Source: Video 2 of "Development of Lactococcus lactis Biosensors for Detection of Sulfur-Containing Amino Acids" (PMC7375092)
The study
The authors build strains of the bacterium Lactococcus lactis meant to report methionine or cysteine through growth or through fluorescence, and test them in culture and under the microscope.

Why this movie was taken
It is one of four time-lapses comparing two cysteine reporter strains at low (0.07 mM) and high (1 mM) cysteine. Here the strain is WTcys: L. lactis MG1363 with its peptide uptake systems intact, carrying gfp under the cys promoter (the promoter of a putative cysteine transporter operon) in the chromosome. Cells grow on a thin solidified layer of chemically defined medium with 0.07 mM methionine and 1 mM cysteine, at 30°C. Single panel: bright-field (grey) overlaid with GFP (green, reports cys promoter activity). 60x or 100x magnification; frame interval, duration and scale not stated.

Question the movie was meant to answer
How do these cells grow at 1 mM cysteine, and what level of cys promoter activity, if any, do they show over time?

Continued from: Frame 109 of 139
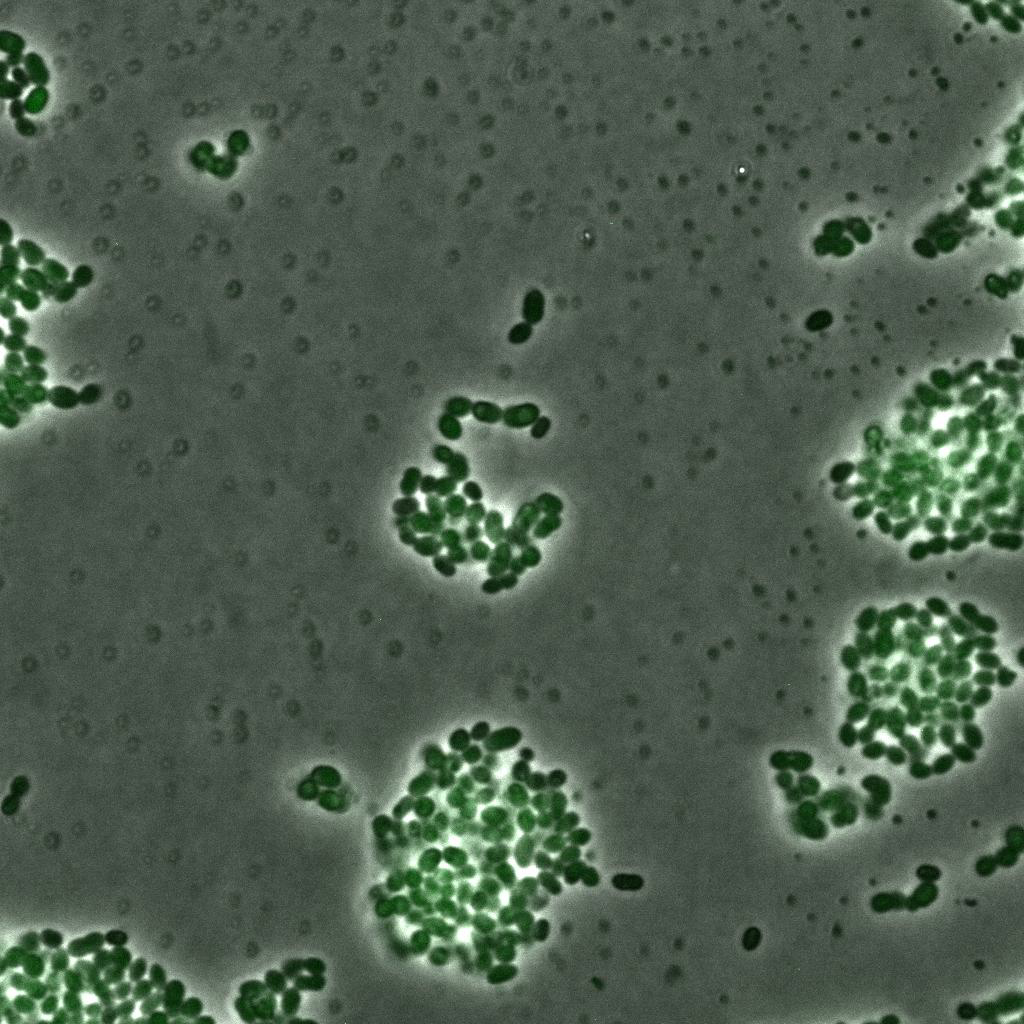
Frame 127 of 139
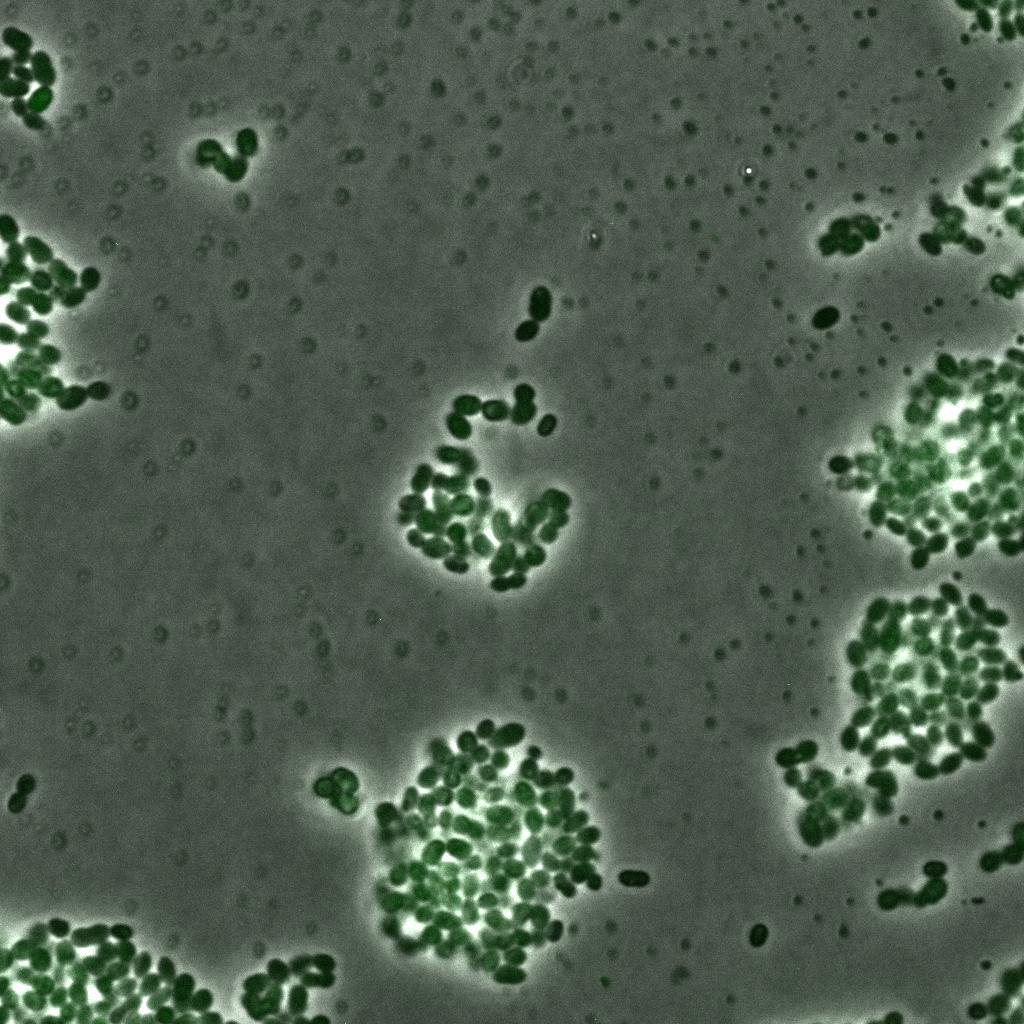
The colonies now expand much less than before. Over a longer run of frames than the last few intervals, the large colony gains only about 6% in area and the central one about 3%; cells mostly reshuffle, with rim cells spreading and gaps opening and closing. The cells are probably slowing as lactic acid builds up or nutrients run down, although growth out of the layer could hide some added cells.

Division has not stopped everywhere. In the chain above the central colony, the long end cell swings away from the dark central single, stands upright and pinches into two late in the interval. The blurred cells near the upper right settle into a sharp, branched group.

The dark single and rod still do not grow. GFP falls by about 10-20% in colonies and isolated cells alike, including the stalled pair, which has hardly grown. Spreading of overlapped cells cannot explain a loss shared by isolated cells, and dilution is too small. New synthesis has probably dropped below the loss by bleaching, and acid may dim GFP too. The left-edge cell fades as well but stays brightest.

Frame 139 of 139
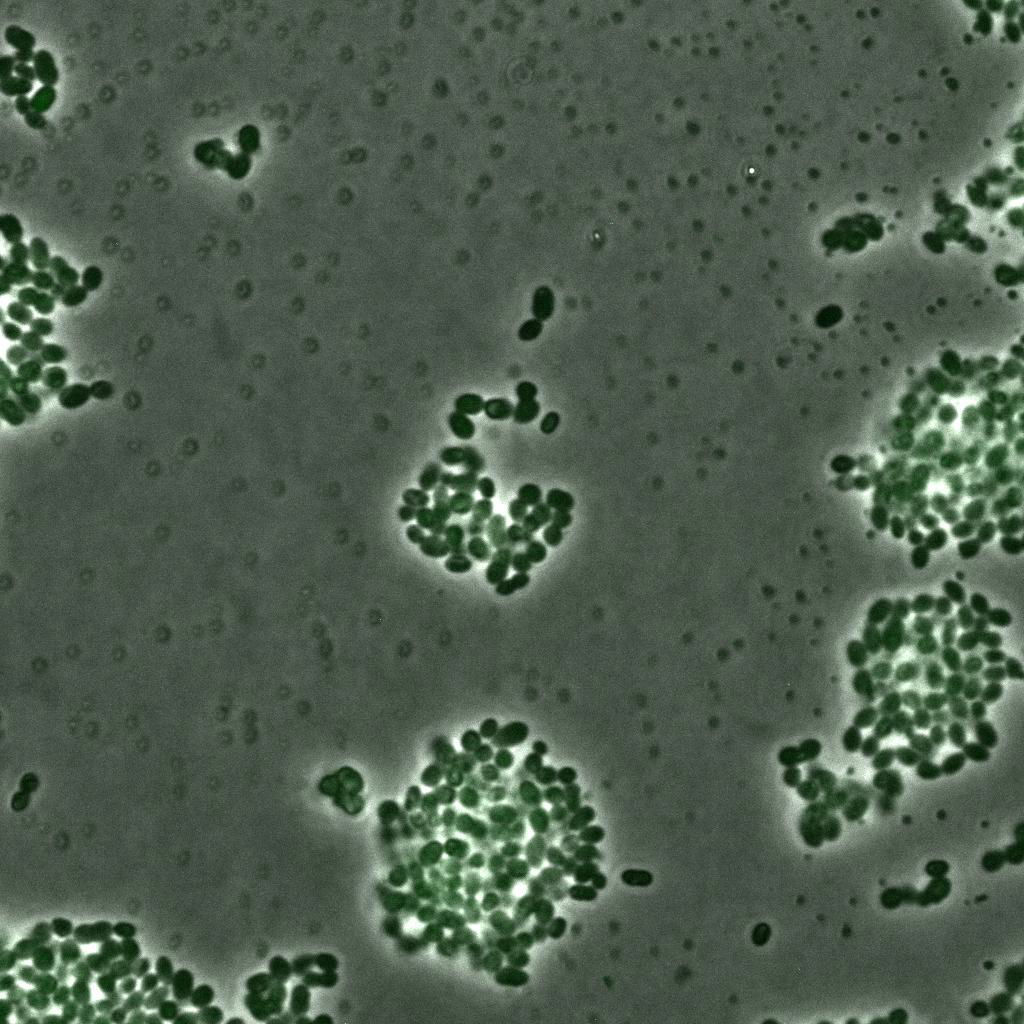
These colonies have nearly stopped spreading, and most of the visible change is cells settling into one layer. The central colony's right arm, blurred at first, resolves midway into distinct cells that partly fill the notch beside it. In the right-hand colony, the overlapping cells gradually separate, and a ring-like cell near that edge becomes a solid ovoid pair. Released crowding and thin-film forces probably pull lifted cells flat. The disc gains few cells, if any, and small chains keep their numbers, supporting a late slowdown, probably from acid or nutrient depletion.

The isolated dark single and rod never grew, so damage or dormancy remains likely, though viability was not tested.

GFP fades further in every colony and in isolated growing cells, back to about its level before fast growth, so flattening of the right-hand colony is only part of why its bright patch disappears. With little growth to dilute it, the loss points to bleaching or acid dimming with little replacement. At the stated 1 mM cysteine, growth is therefore robust but uneven, and cys promoter activity appears modest, highest during growth; separating it from autofluorescence needs a gfp-free control.

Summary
*Lactococcus lactis* grows by building wall at midcell, splitting into ovoid daughters that often stay attached. In this strain, GFP reports cys promoter activity. The frame interval is unknown, so times are frame numbers.

Frames 1-7 show five sparse founders that do not clearly grow. By frame 8 the field has changed, so their fate is unknown. The new field already holds singles, pairs and packed patches. Through about frame 40 its cells enlarge slowly, by about 12-30%, and mostly finish existing septa. New division is clear by frame 58. A chain of about four cells then becomes a disc of about 45-50 by frame 94, while dark singles do not grow. One bright cell abruptly shrinks and loses GFP at frame 81.

Attached daughters make chains that buckle into colonies; crowding tips some cells out of the layer. From about frame 109 to 139 colonies hardly expand and lifted cells settle flat, probably as acid accumulates or nutrients run down. GFP drifts down at first, rises about one and a half times during fast growth, peaks near frames 95-105 and falls back by the end.

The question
At the stated 1 mM cysteine, these cells grow well after a slow start, but unevenly: frames 58-94 show the fast phase and frames 109-139 the slowdown. GFP is weak throughout yet not constant. From frame 40 to about 99 it rises in growing cells, isolated ones included, so synthesis outpaces dilution. The dark cells stay near zero and a stalled pair fades. Overlap brightens some interiors but cannot explain isolated cells. The cys promoter is therefore probably active at a modest level during growth.

Weakness alone does not show repression by cysteine. In the paper's movie of the same strain at 0.07 mM, GFP is also weak, rises only about 1.3-fold and fades late. In its movie of the other reporter strain at 1 mM, GFP rises many-fold. Display settings may differ between movies, so strengths cannot be ranked exactly. Autofluorescence needs a gfp-free strain; the dose, absolute growth rate and early continuity cannot be checked.

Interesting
First, lineages differ greatly. From frame 58 to 94 the disc gained about three and a half doublings, the large patch roughly one, and the pair above the central dark single none. Unequal lag, cell damage or local crowding could explain this. The difference is clear, the cause is not. Viability dyes and single-lineage tracking from known culture ages would test it.

Second, GFP follows growth state. One left-edge cell brightens about twofold between frames 44 and 76 without obvious division, so it made new GFP rather than keeping old GFP. The lower-left cell that collapsed at frame 81 kept fading afterwards, which fits leakage through a failed envelope. Confidence is moderate for new synthesis and lower for leakage; a short-lived reporter plus a membrane-integrity dye would help.

Third, colonies of different sizes slow over the same late period as GFP fades, suggesting a shared limit such as acidification. Acid also dims many GFPs, but the late fade is similar in speed to that of the stalled pair throughout fast growth, which fits bleaching. It also occurs in the paper's other cysteine movies I compared, so it is not specific to 1 mM cysteine. Buffered gel, a pH sensor and reduced exposure would separate these.

